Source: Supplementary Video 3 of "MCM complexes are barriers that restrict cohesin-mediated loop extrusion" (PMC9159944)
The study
The authors ask whether MCM complexes, the replicative helicase loaded onto DNA in G1 phase, affect how cohesin moves along DNA and folds the genome. They use mouse zygotes, human HCT116 cells, simulations and purified proteins.

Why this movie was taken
It belongs to the purified-protein, single-molecule part; no cells are present. A linear 21 kb DNA carrying one yeast origin (ARS1, about 5.3 kb from one end) is tethered at both ends to a slide. Yeast MCM was loaded with ORC, Cdc6 and Cdt1, then human cohesin was added. A high-salt wash removed free protein and loading factors. Imaging is by TIRF at 0.15 M NaCl without buffer flow, at about 6 frames per second; the clock is in seconds. Four panels, left to right, show the same molecule: DNA (blue, SYTOX Orange, stained after imaging, so probably a still), MCM (magenta, LD655 on Mcm6), cohesin (green, Halo-tag dye on SCC1) and merge. Dyes can bleach. No scale bar.

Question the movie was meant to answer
How does cohesin move along this DNA over time, and where does it go relative to the MCM position?

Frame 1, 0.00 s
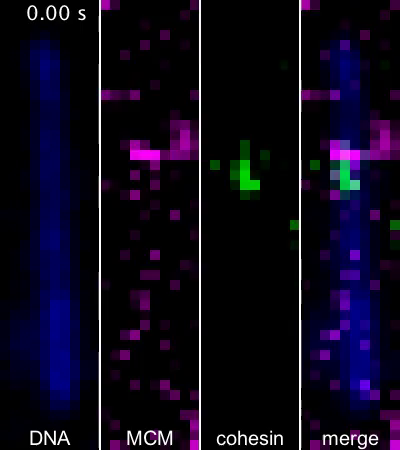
The system is two ring-shaped complexes sharing one DNA molecule. ORC, Cdc6 and Cdt1 load MCM at an origin, normally as a head-to-head double hexamer that encircles duplex DNA and stays inactive until S phase. Cohesin can also entrap DNA. In other work it slides along DNA by fast diffusion that does not need ATP (PMC5167347), whereas loop extrusion needs ATP and NIPBL. Because the wash removed free protein and there is no flow, any movement here will probably be diffusion of the cohesin already bound. The test is whether cohesin can pass MCM, or whether MCM blocks it, sticks to it or is pushed along. Either is plausible: diffusing cohesin passed many nucleosomes, about 11 nm across, but never obstacles of about 21 nm (PMC5167347), and MCM is probably near that limit.

At the start, both complexes have survived the wash on the same DNA. MCM sits a little over a quarter of the way from one tether, close to where ARS1 should lie if that is the origin-proximal end, which fits origin loading. Cohesin lies immediately beside it, toward the longer arm, about 1 kb away if the DNA is evenly stretched. That is near the optical resolution limit, so they may or may not be touching. The MCM-channel signal beside the DNA is probably surface-bound protein. One frame cannot show whether cohesin is held here or just passing.

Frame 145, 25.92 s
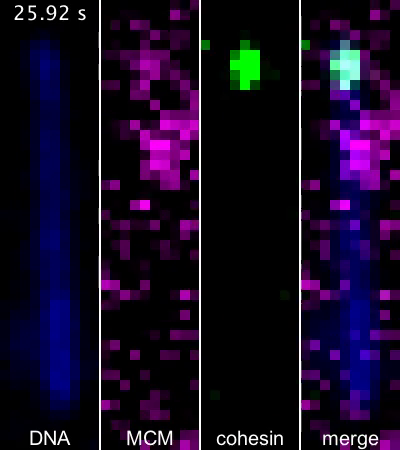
Cohesin is sliding back and forth along the DNA and getting past MCM often, so its starting position beside MCM was not a stable attachment. Within about 21 s it passes MCM nine times, in both directions. It reaches the origin-proximal tether by 3 s and again at 6 s, makes excursions of 4 to 7 kb into the longer arm at about 4, 8 and 11 s, and gets close to the far tether at 14 s. It re-enters the short arm at about 21 s and now sits near the origin-proximal tether. The reversals, without flow, fit thermal diffusion better than directional movement.

MCM stays near ARS1 throughout, so cohesin neither pushes it nor carries it along. In these first seconds MCM hardly hinders cohesin. Cohesin probably passes with its ring around the MCM-bound DNA, but brief release and rebinding beyond MCM cannot be excluded.

MCM's signal at ARS1 drops abruptly by about half at about 22 s, within a second of cohesin's last passage, and the remainder stays in place. This is probably bleaching of one of at least two labelled MCMs, as a double hexamer would carry, but loss of one MCM cannot be excluded.

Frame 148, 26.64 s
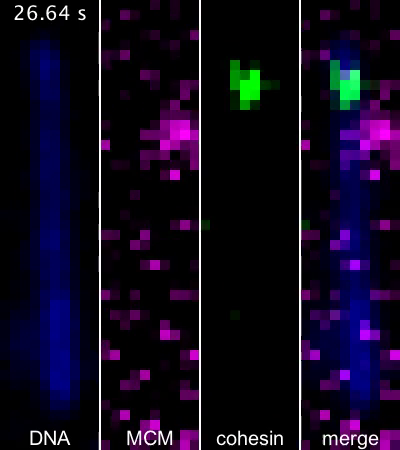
Cohesin makes a quick excursion from the tether toward MCM and back, staying on the short arm. It slides about 2 to 2.5 kb toward MCM by 26.28 s, assuming evenly stretched DNA, then gives back more than half of that by 26.64 s. Several kilobases per second, with a reversal, is faster than the roughly 1 kb/s reported for cohesin loop extrusion elsewhere, and fits thermal sliding better.

At its closest sampled point, cohesin's spot still lies about 2 to 3 kb from the MCM position, so this is not a clear encounter. It may simply have reversed at random; a brief bounce off MCM between sampled frames cannot be excluded. Nor does cohesin stay stuck at the DNA end.

MCM signal remains weak but detectable near ARS1, while the brighter part now lies beside the DNA, probably on the surface. That flicker is too noisy to show MCM moving or leaving.

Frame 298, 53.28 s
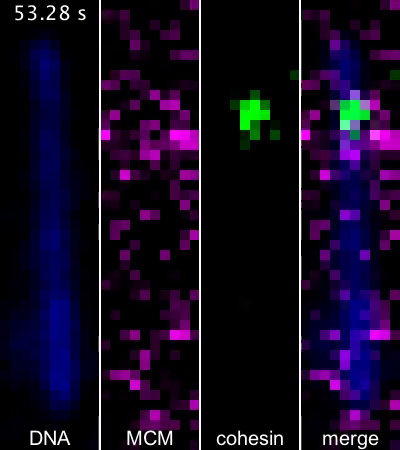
Cohesin keeps diffusing but is now confined to the short arm between the origin-proximal tether and MCM. It shuttles between the two within seconds: it comes up to MCM at about 28, 36, 39, 40, 48 and 52 s, turns back each time, and lies about 1 kb short of it now. Its centre never goes measurably beyond MCM.

A cohesin that passed MCM freely should spend most of its time on the longer arm. About 32 s on the short arm, with repeated approaches that end in retreat, therefore suggests that MCM turns cohesin back: a strong but passable barrier, given the earlier passages. Chance is an unlikely explanation, because cohesin slides the whole short arm in about a second; on a companion DNA without MCM, cohesin stayed within a matching end segment for at most about 11 s. Why MCM let cohesin through so readily in the first 21 s is unclear. The change came at about the time MCM's signal halved, which may be coincidence.

Cohesin overlaps MCM for about a second near 28 s but does not stay, so any contact is brief. MCM's signal, though noisy, persists near ARS1, so repeated approaches have not visibly displaced it.

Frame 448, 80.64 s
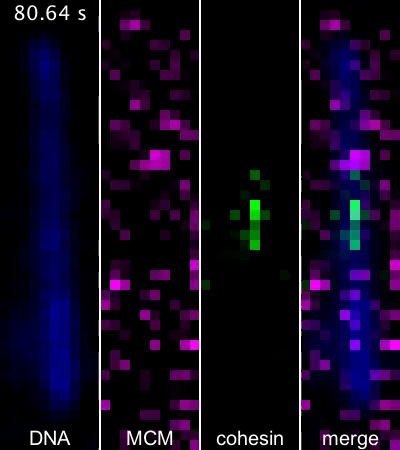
Cohesin escapes the short arm: after about 57 s on the origin-proximal side it crosses MCM at about 78.7 s and slides into the longer arm. Before that it lies at or within about 1 kb of MCM for nearly 2 s, from 53.6 to 55.4 s, then runs between tether and MCM every second or two. It reaches MCM more than a dozen times and turns back from all but the last. Once past, it slides about 13 kb beyond MCM within a second, then returns to about 4 kb beyond by 80.64 s.

Many approaches followed by retreat, then a single passage, strengthen the view of MCM as a barrier that diffusing cohesin only occasionally passes, although optical overlap does not prove contact and crossings shorter than the sampling interval remain possible.

Beyond MCM, cohesin's signal is spread over several kilobases, probably by rapid sliding during the exposure; its total signal is unchanged, so it has not bleached. MCM remains near ARS1 after cohesin has passed, so cohesin neither evicted nor dragged it.

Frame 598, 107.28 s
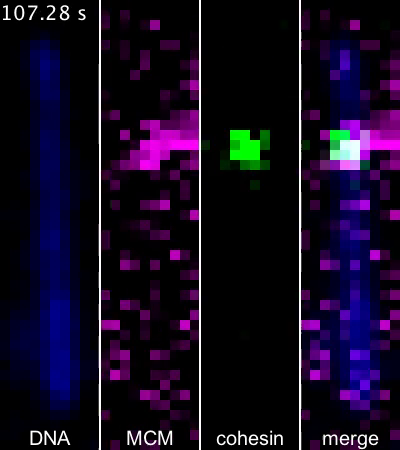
Cohesin passes MCM again at about 91.4 s, this time from the longer arm back to the origin-proximal side, after about 12 s away. On the longer arm it ranges from 1 to about 10 kb beyond MCM, with one close approach at 86.8 s that ends in retreat. It is roughly 3 kb past MCM on the short arm by 94 s. From then on it again runs between tether and MCM, reaching MCM several times between 92 and 107 s without passing, and now overlaps it. Such reversals still fit thermal diffusion.

The return needed few approaches, whereas the escape before it followed about twenty. Passage therefore looks like a matter of chance at each encounter. The present overlap could be contact, another turn or the start of a crossing.

Cohesin's signal is bright and compact again, so rapid sliding explains its spread at 80.64 s better than bleaching. MCM persists near ARS1. The MCM-channel signal beside the DNA has been there since the start and stays in place, so it is probably surface-bound protein rather than more MCM loaded; where the two overlap, some cohesin signal probably leaks into the MCM channel.

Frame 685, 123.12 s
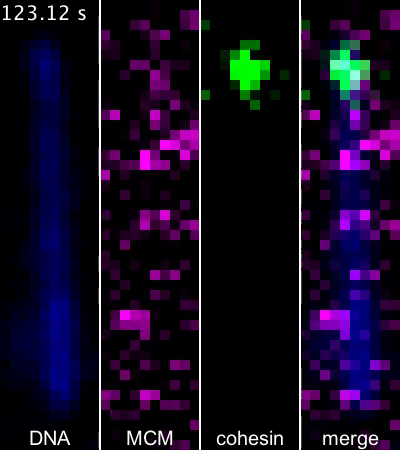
Cohesin stays on the short arm and keeps running between MCM and the origin-proximal tether without crossing. It does not settle at MCM. It is at MCM until 108.0 s, close to the tether at 108.4 s, back at MCM at 108.7 s and near the tether again at 109.1 s. It makes about eight such approaches in these 16 s, the longest stays at MCM lasting only about 1 s, at 107 to 108 and 112 to 113 s. It then moves from MCM at 122.4 s to about 5 kb away, near the tether, by 123.12 s.

Such brief visits give no sign of a lasting cohesin–MCM contact. They are what repeated collisions with a barrier would produce as cohesin diffuses in a segment of about 5 kb, which it can cover in less than half a second. Every approach here ends in retreat to the side it came from, which supports MCM as a barrier that cohesin seldom passes.

MCM's signal is still detectable near ARS1, so these collisions neither evict it nor push it along.

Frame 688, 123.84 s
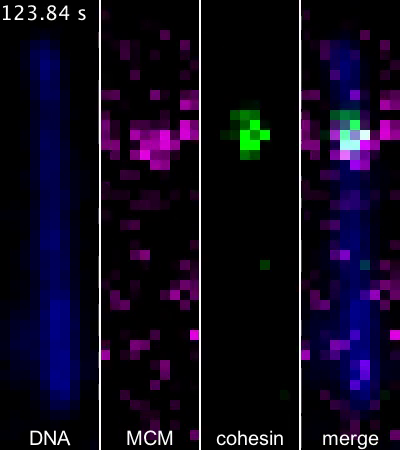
Cohesin slides back from near the origin-proximal tether to MCM in under a second. It covers about 3.5 to 4 kb between 123.12 and 123.84 s, assuming evenly stretched DNA, in two similar steps through an intermediate position at 123.48 s. It was at MCM less than a second before it was near the tether, so this is one more round trip on the short arm, as expected for thermal diffusion between two ends. The mean speed, roughly 5 kb/s, is again well above loop-extrusion rates reported elsewhere, 0.5 to 2 kb/s (PMC12358912).

Cohesin now partly overlaps MCM, with its centre about 1 kb short of MCM on the short-arm side. This is a new encounter, but not yet a crossing: the two spots cannot be resolved well enough to show contact, and a single frame cannot show whether cohesin will pause, retreat or pass.

MCM's signal remains near ARS1 and shows no shift toward the longer arm, the direction in which an arriving cohesin would push it.

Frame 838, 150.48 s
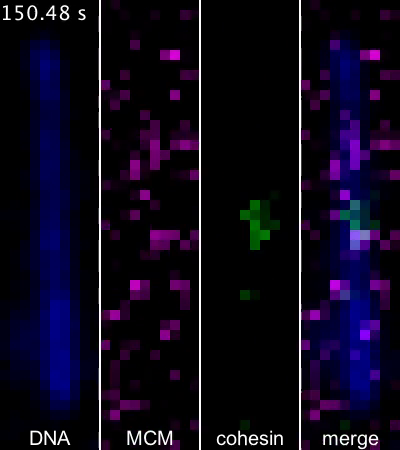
Cohesin crosses MCM again into the longer arm, at about 142.8 s, the twelfth clear passage. Until then it keeps running between the origin-proximal tether and MCM, with about ten more approaches that end in retreat and no long stay at MCM. The whole stay on the short arm lasted about 51 s. Once past, it reaches the far tether by 145 s, returns to MCM at 146.2 s with its centre about 1 kb on the short-arm side, and goes straight back. That could be a brief double crossing or only a touch. By 150.48 s it is about 4 kb beyond.

Two stays of nearly a minute each, with some fifty approaches to MCM and two passages, indicate that MCM turns cohesin back at most encounters but is not absolute.

MCM's signal persists near ARS1 after cohesin leaves, so this passage neither evicted nor dragged MCM. The separate MCM-channel signal beside the DNA vanishes in one step at about 133 s, as single-dye bleaching or detachment of a surface-bound molecule would give. Cohesin is now much dimmer than on its earlier visits to the longer arm, when it moved just as fast, so bleaching or another loss of fluorescence is more likely than motion blur alone.

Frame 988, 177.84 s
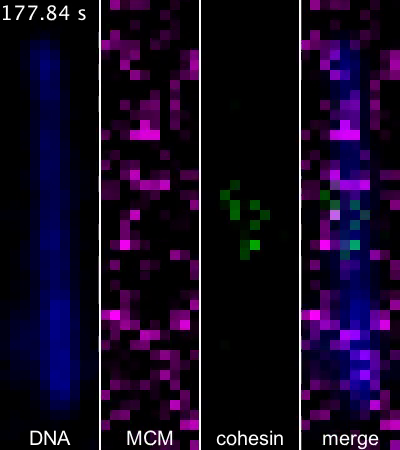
MCM's signal at ARS1 disappears in a single step at about 160.5 s and does not return. Cohesin is then near the far tether or several kilobases away, so no passage or collision accompanies the loss. Bleaching of the last dye is the likeliest cause, but unloading would look the same.

Cohesin explores nearly the whole DNA, mostly the longer arm. It comes within 1 to 2 kb of MCM at 152 and 155 s, turns back both times, and spends most of 154 to 164 s close to the far tether. It returns to ARS1 at about 164 to 166 s, is on the short-arm side, about 2 kb past it, at 168 s, and is back in the longer arm by 169 s, about 10 kb beyond by 173 s. These reversals still fit thermal diffusion.

The two retreats before MCM faded fit a barrier from this side too, though chance could explain them. The two passages at about 168 to 169 s came after MCM had become undetectable, so they are not evidence of bypass. Scattered MCM-channel signal near ARS1 from then to 177.84 s is no stronger than elsewhere. Cohesin stays dimmer than in the first two minutes.

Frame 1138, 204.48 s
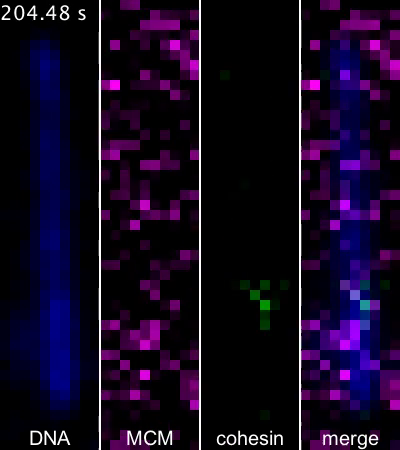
Cohesin crosses ARS1 once more and returns: at 178.56 s it is on the origin-proximal side, at 179 s close to that tether, and by 180.7 s back in the longer arm. MCM is already undetectable, so these two passages cannot tell bypass of an unseen MCM from free sliding past an empty origin.

Cohesin then stays in the longer arm. It reaches the far tether repeatedly, for example at about 183, 187, 190, 194, 198 and 202 s. It approaches ARS1 at 186 s, to about 1 kb, and at 190 and 193 s, to 1.5 to 2 kb, turning back each time. These reversals still fit thermal sliding. A stay here needs no barrier, since this arm makes up about three quarters of the DNA, although an MCM that is dark but still loaded would also turn cohesin back.

Cohesin's signal drops again at about 204 s, to less than half within a short time. It is still there and still moving at 204.48 s, so this is probably bleaching rather than release from the DNA.

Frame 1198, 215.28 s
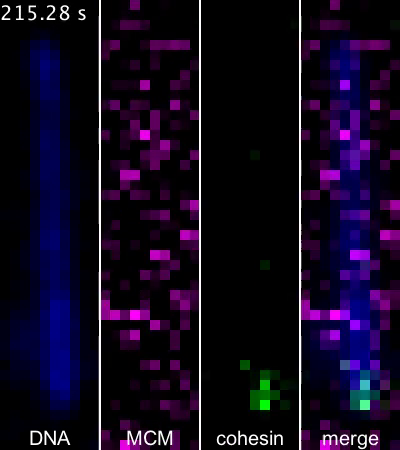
Cohesin sweeps the longer arm in large, rapid reversals, without a detected crossing of ARS1. It is about 8 kb from the far tether at 206.64 s, reaches within about 1 to 2 kb of ARS1 at 208.8 to 209.5 s, is beside the far tether at 210 s, and comes back to within 1 to 2 kb of ARS1 at 212 and 213.84 s. By 215.28 s it is beside the far tether again, more than 12 kb away, a mean of roughly 8 to 9 kb/s. Both the speed and the reversals favour thermal sliding over extrusion, and cohesin leaves the DNA end as readily as it reaches it.

Three turns close to ARS1 could be rebounds from MCM that is still loaded but dark. MCM cannot be told from noise there, and on a companion DNA without MCM cohesin also stayed on one side of the matching position for more than 30 s, so chance reversal remains plausible.

Cohesin is now dim along the whole arm, even beside the tether, compared with the same places earlier. Blur may thin its signal further in mid-span, but bleaching probably accounts for most of the loss, and positions are less certain than before.

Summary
MCM was loaded near ARS1 on a doubly tethered DNA, and one diffusing cohesin spot, bound through a high-salt wash, slid along the same molecule for 215 s. Its rapid reversals without flow fit thermal diffusion rather than loop extrusion. In the first 21 s cohesin passed MCM nine times and visited both tethers. MCM's signal then fell by about half in one step, at about 22 s. From 21 to 79 s cohesin stayed on the short, origin-proximal arm, running between the tether and MCM (53.28 s). It crossed into the longer arm at about 79 s (80.64 s), returned at 91 s, and stayed on the short arm until 143 s with frequent approaches to MCM (107.28, 123.84 s) and no long pause there. It then crossed into the longer arm (150.48 s). MCM stayed at ARS1 until its signal vanished in one step at about 160.5 s. Afterwards cohesin crossed ARS1 four more times, between 167 and 181 s, then stayed in the longer arm to the end (215.28 s) while its own signal faded.

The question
The movie answers the question partly. It shows cohesin diffusing in both directions over nearly the whole DNA. About twelve clear passages while MCM was detectable show that MCM is passable, and its fixed position argues against pushing or eviction. From 21 to 160 s, however, only three clear passages occurred, and cohesin turned back from nearly all of some fifty approaches on the short arm. On a companion DNA without MCM, cohesin passed the matching position about 45 times in 216 s and stayed in a matching end segment for at most about 11 s. On another DNA with MCM it never passed. MCM here therefore acts as a strong but occasionally passable barrier. The movie cannot prove contact, exclude release and rebinding, or catch crossings shorter than its frame interval. It shows one molecule, passages after 160.5 s do not test bypass, and it does not test active extrusion.

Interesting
1. Passage from the short arm was rare per approach after 21 s: about two in fifty, within the time resolution. Visits to MCM lasted at most about 2 s, so the barrier seems to reflect cohesin rather than hold it. Fairly sure for this molecule. Faster tracking of many molecules, with MCM and with inert roadblocks of known size, would give passage probabilities.

2. MCM was much easier to pass in the first 21 s, and the change came within a second of the drop in MCM signal. If that drop was bleaching, as seems likely, the timing is coincidence and cohesin or MCM may have changed state unseen. If one MCM was lost, the smaller complex would, surprisingly, be the better barrier; salt-stable single as well as double hexamers are known (PMC7998030). Low confidence. Comparing passage rates before and after such steps in many molecules would test it.

3. After MCM became undetectable, cohesin crossed ARS1 four times in 15 s, then turned back 1 to 2 kb beyond it several times. Bleached MCM may still restrict it, or the origin may be empty. Very low confidence. A more photostable or second MCM label, or re-staining MCM with antibody after imaging, would separate bleaching from unloading.

